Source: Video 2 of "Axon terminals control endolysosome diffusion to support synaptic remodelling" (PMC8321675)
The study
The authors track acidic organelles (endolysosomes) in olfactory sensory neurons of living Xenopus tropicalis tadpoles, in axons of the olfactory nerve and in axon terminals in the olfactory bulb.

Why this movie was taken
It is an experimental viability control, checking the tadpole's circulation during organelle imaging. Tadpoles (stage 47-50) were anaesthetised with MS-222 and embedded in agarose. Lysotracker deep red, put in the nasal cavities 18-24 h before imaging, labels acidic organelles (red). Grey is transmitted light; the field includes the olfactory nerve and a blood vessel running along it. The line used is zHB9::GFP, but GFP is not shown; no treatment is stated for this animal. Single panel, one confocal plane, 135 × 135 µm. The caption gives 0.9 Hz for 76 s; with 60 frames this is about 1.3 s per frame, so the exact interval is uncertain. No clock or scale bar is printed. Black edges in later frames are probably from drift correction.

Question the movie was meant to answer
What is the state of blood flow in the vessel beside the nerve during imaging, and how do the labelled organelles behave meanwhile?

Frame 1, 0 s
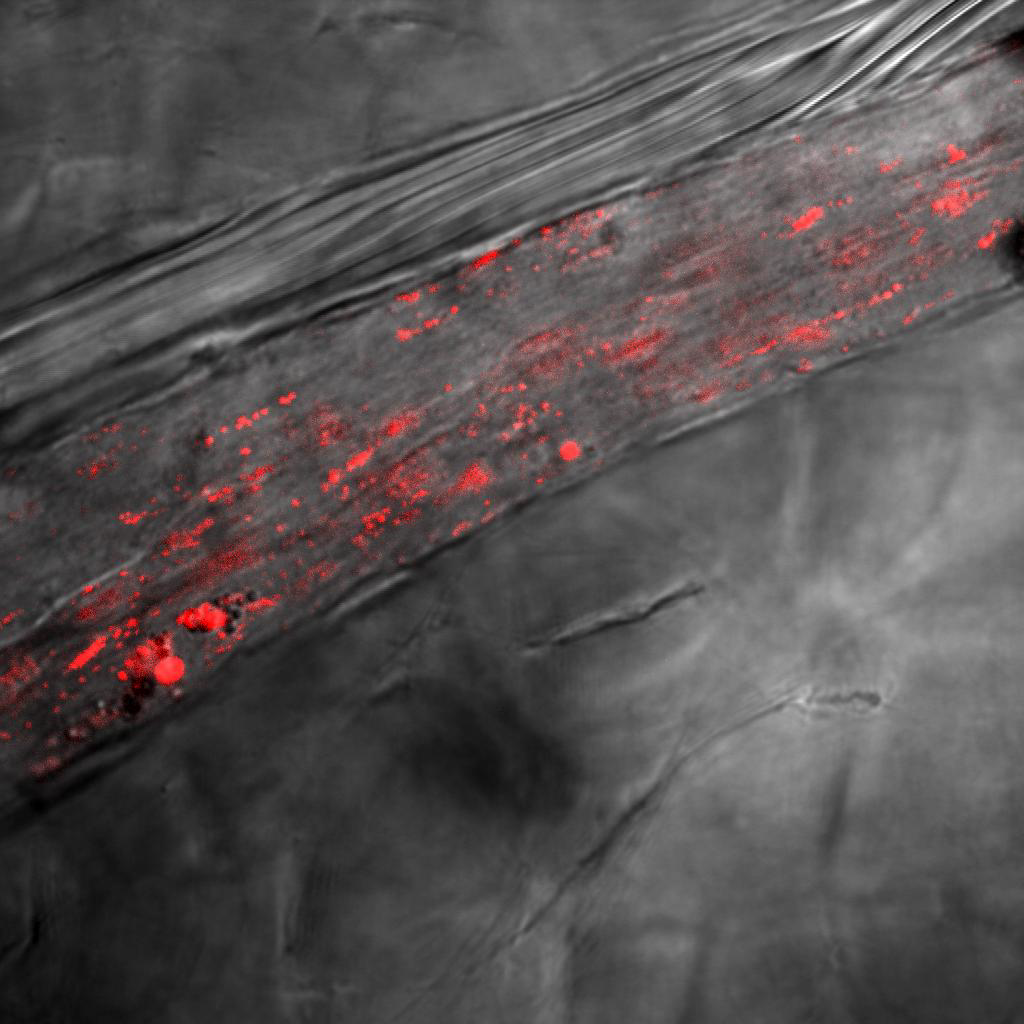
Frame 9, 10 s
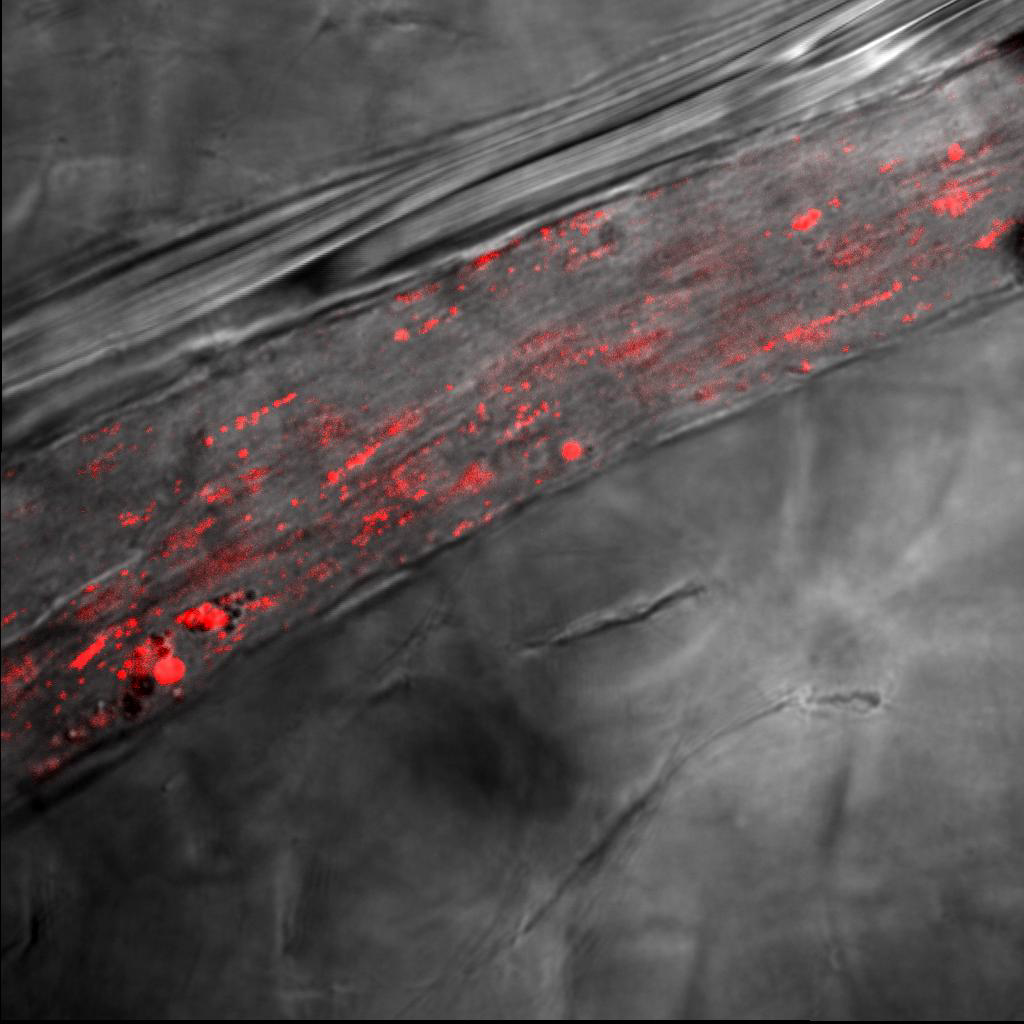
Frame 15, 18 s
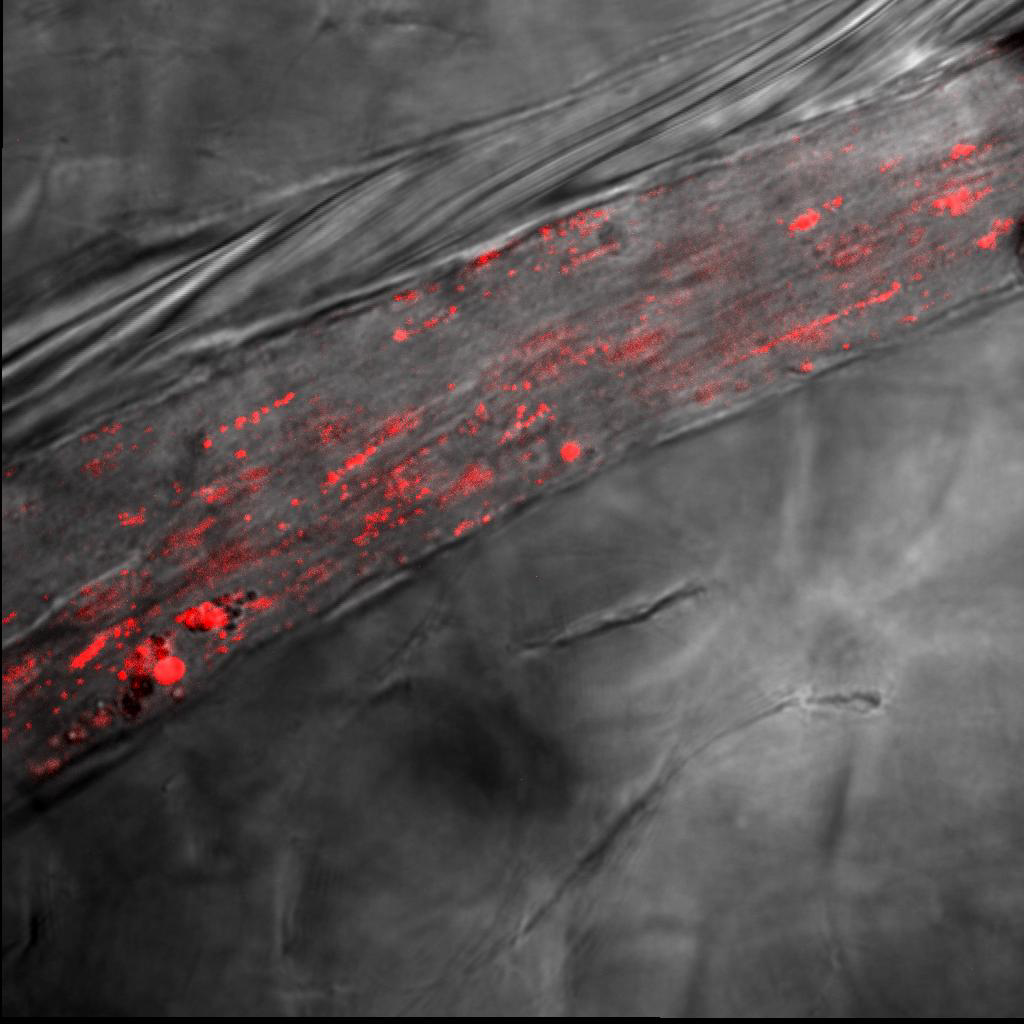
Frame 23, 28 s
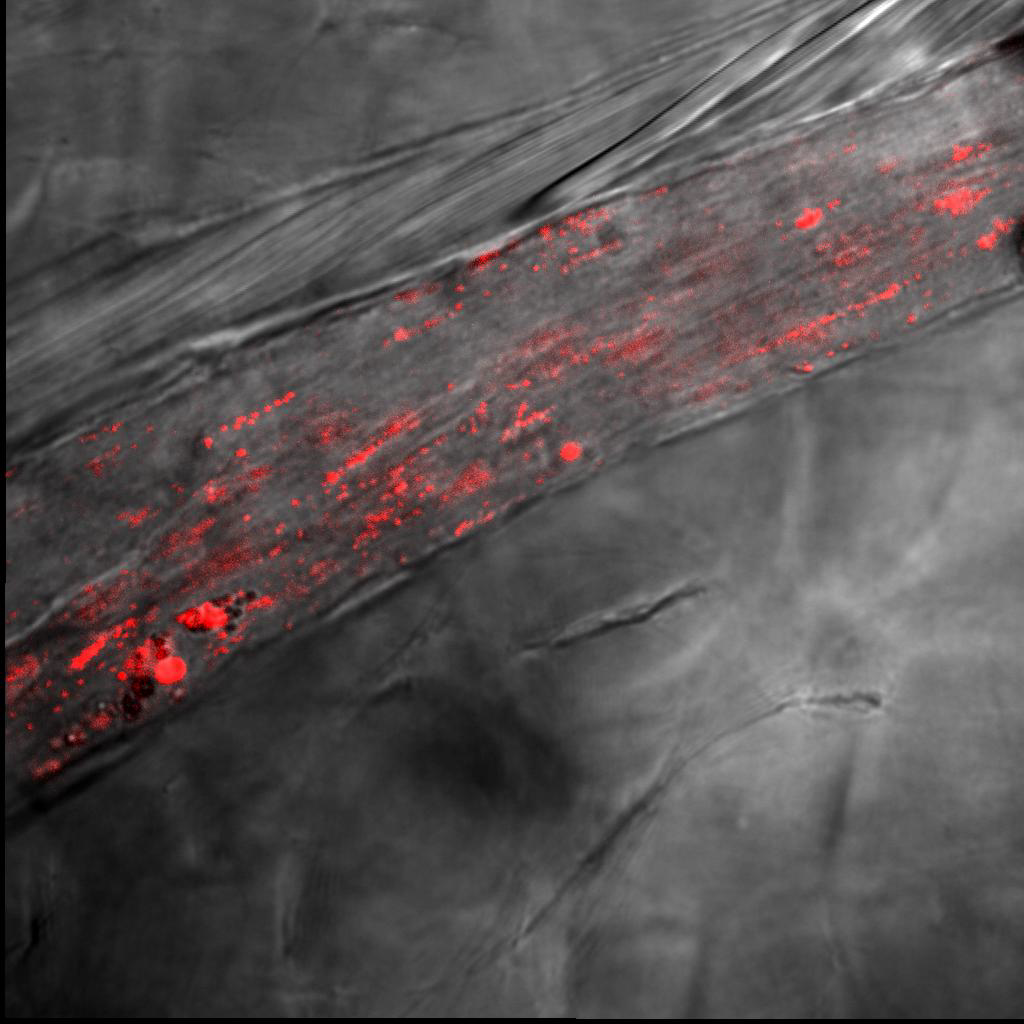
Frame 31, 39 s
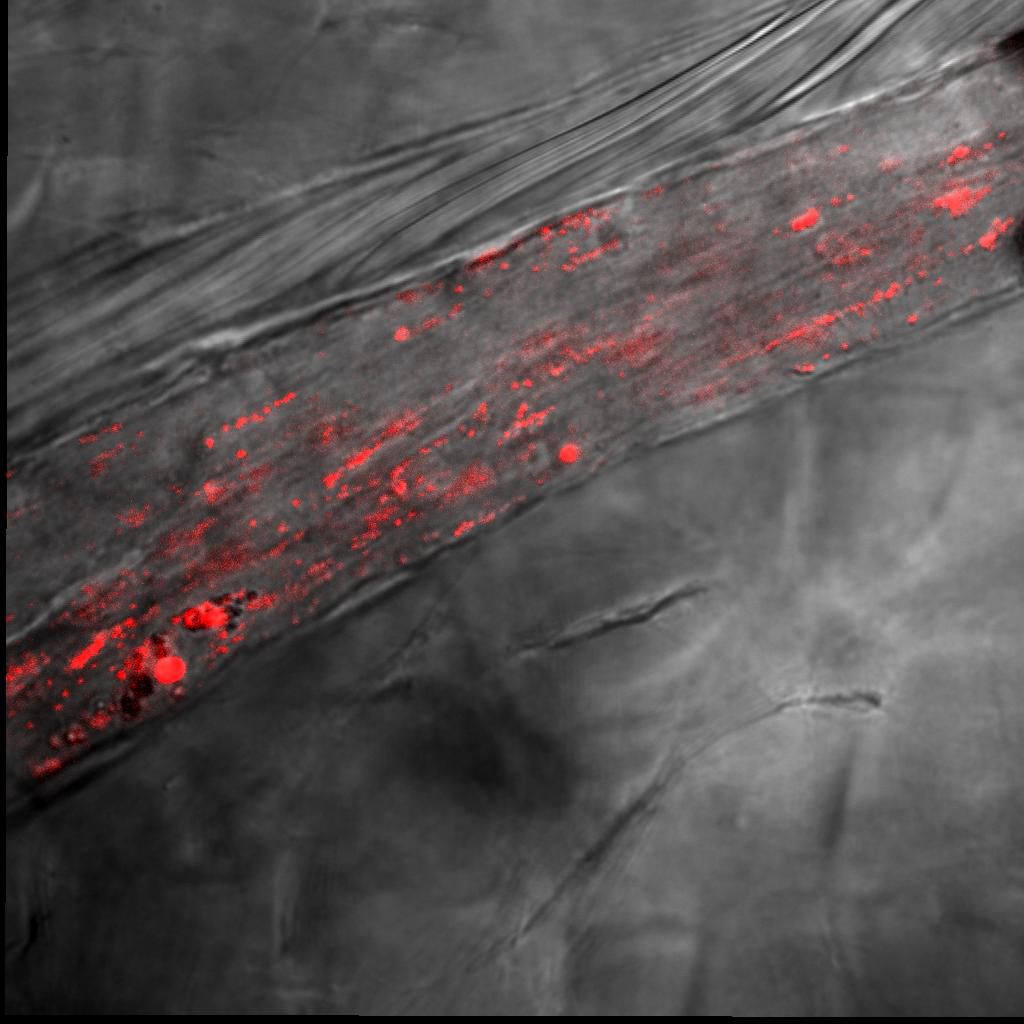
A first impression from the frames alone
Red cell streaks steepen progressively, suggesting perfusion falls during a viability control. Seen: early streaks lie almost along the vessel, while from about 41 s many cut obliquely across it, most strongly at 52, 58 and 76 s. Oval cell outlines also become more common. Earlier notes measured a rise in tilt from about 6 to 18 degrees. Established: for cells moving with the scan's advance, slower cells give shorter, steeper streaks. Inference: local flow slows without stopping, perhaps from anaesthesia, agarose pressure, vessel tone or heart rate. This matters because the recording is meant to show stable circulation. The focal plane drifts too, so part of the trend could come from sampling slower layers of the stream.

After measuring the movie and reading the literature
Blood cells slow during a tadpole viability check
In one 76-second movie meant to show healthy circulation beside a tadpole's olfactory nerve, the blood-cell streaks steadily steepen, most likely because the cells in that vessel slow by about a third without stopping, although the focus also drifts.

This recording was made to show that circulation was running while organelles were tracked. Moving blood is visible throughout. The question is whether it runs steadily. It is one vessel in one animal, and the other three movies show no bloodstream. The decisive test, scanning with focus held or refocusing alone, cannot be done on this file.

The observation holds. Streaks lie at 6.4 degrees to the vessel axis in the first ten frames and 17.6 in the last ten, in all positions along and across the lumen, while static nerve tissue keeps its orientation. All 20 of the last 20 frames are steeper than any of the first ten, although individual steps go both ways.

A raster scan draws a moving cell as a sheared shape. When the cell moves with the slow scan, slower cells appear shorter and steeper. Assuming a slow scan of 106 um/s, the row-to-row displacement gives about 222 um/s at first and 142 at the end. Simulated scans of a plug-like stream at 220 and 140 um/s give 6.7 and 15.6 degrees, close to the movie. Tilt and displacement are related measures, and both depend on assumed cell shape.

Focus is the serious rival. Static detail drifts out of focus steadily, and this tracks the tilt. Texture also narrows from 8.7 to 6.5 pixels, more than slowing alone gives in simulation, and blur by itself can lower the displacement speed by up to 12%. So optics, or cell appearance, contributes. Three findings limit it: blurring early frames does not raise their tilt; the profile across the vessel is flat, unlike sheared flow; and the 12-um width does not change. I infer a blunt stream with few slow layers to refocus onto. Gaussian blur only approximates defocus, and real cells resist the shear used in the simulation. After detrending, streak length does not follow tilt.

Heartbeat aliasing is unlikely but weak or frame-locked pulses are not excluded.

I judge real slowing about 75% likely. Speed, not perfusion, is what was estimated. Anaesthetic, mounting pressure, cooling, vasomotion and light exposure are untested causes, and 76 s could be one limb of a slow fluctuation. The organelle image changes at a constant rate, so nothing here undermines the mobility results.

The paper uses the movie qualitatively, and the text passages, six opened figures and review file contain no flow speed. The nearest paper, PMC4059650, knows both the optical effect and tadpole flow measurement. What remains is a modest caution about this one control: visible flow is not necessarily constant flow.

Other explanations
1. Focus drift as main cause (about 15-20%; a minor share is likely). FOR: drift is real, inseparable in trend from tilt, and texture narrows beyond what slowing predicts. AGAINST: early blur does not raise tilt, the profile is flat and plug-like, width is stable. Limits: Gaussian blur is not true defocus; the simulation shears continuous texture, whereas real cells resist shear.

2. Change of cell shape, orientation or stacking as main cause (about 5-10%). FOR: late oblique repeated lines and ovals, narrower texture, shape-dependent tilt. AGAINST: row displacement falls in parallel, though it also depends partly on shape.

3. Heartbeat aliasing (under 5%). FOR: beats are not resolved frame to frame. AGAINST: all row bands rise together; best periodic component 0.058 is under the shuffle 95% of 0.068, and an injected 3 deg wave is recovered. Weaker or frame-locked pulses are not excluded.

4. Registration or warping (under 2%): static orientation is constant and shifts are under 1 px.

5. Causes if slowing is real, all untested: MS-222, agarose pressure, cooling, slow vasomotion, laser light. No widening or narrowing trend is seen in this segment.

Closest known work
Nearest, PMC4059650 (passages opened): THG raster images show red cells lengthened when moving with the scan and shortened against it; line scans measure flow in MS-222-anaesthetised Xenopus laevis tail vessels. Same: optical effect, tadpole, anaesthetic. Differs: other species, vessel and method; no progressive fall in the passages read.

PMC6610068 (passages opened): equations for apparent cell size and speed under scanning. Same geometry; mouse brain.

PMC7758475 (passages opened): red-cell velocity in mouse sural nerve vessels, lower when the limb is cooler. Same: nerve-associated microvessels and a possible cause. Differs: mouse, controlled temperature.

PMC4077833 (opened): MS-222 in Xenopus laevis tadpoles; searching heart, cardiac, blood and circulation returned no circulation data.

PMC13604212 (not opened; search abstract only): says MS-222 can suppress cardiac function in zebrafish.

What is left as new: only this instance, a trend in apparent flow speed within this one published viability control.

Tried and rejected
Heartbeat period search: nothing above the shuffle null, injected wave recovered. Frame-to-frame link of tilt with streak length or focus: none. Diameter trend: none. Elliptical-cell inversion to speed failed for aspects 0.6 and 1.6; tilt is non-monotonic in speed for elongated cells. Parabolic-flow simulation: tilt 1.1-2.4 deg and opposite tilts across the vessel, does not resemble the movie. Horizontal-width invariance as a pure-speed test: failed, the width narrows. Other movies as controls: no blood stream. Trend in red-channel decorrelation: none.

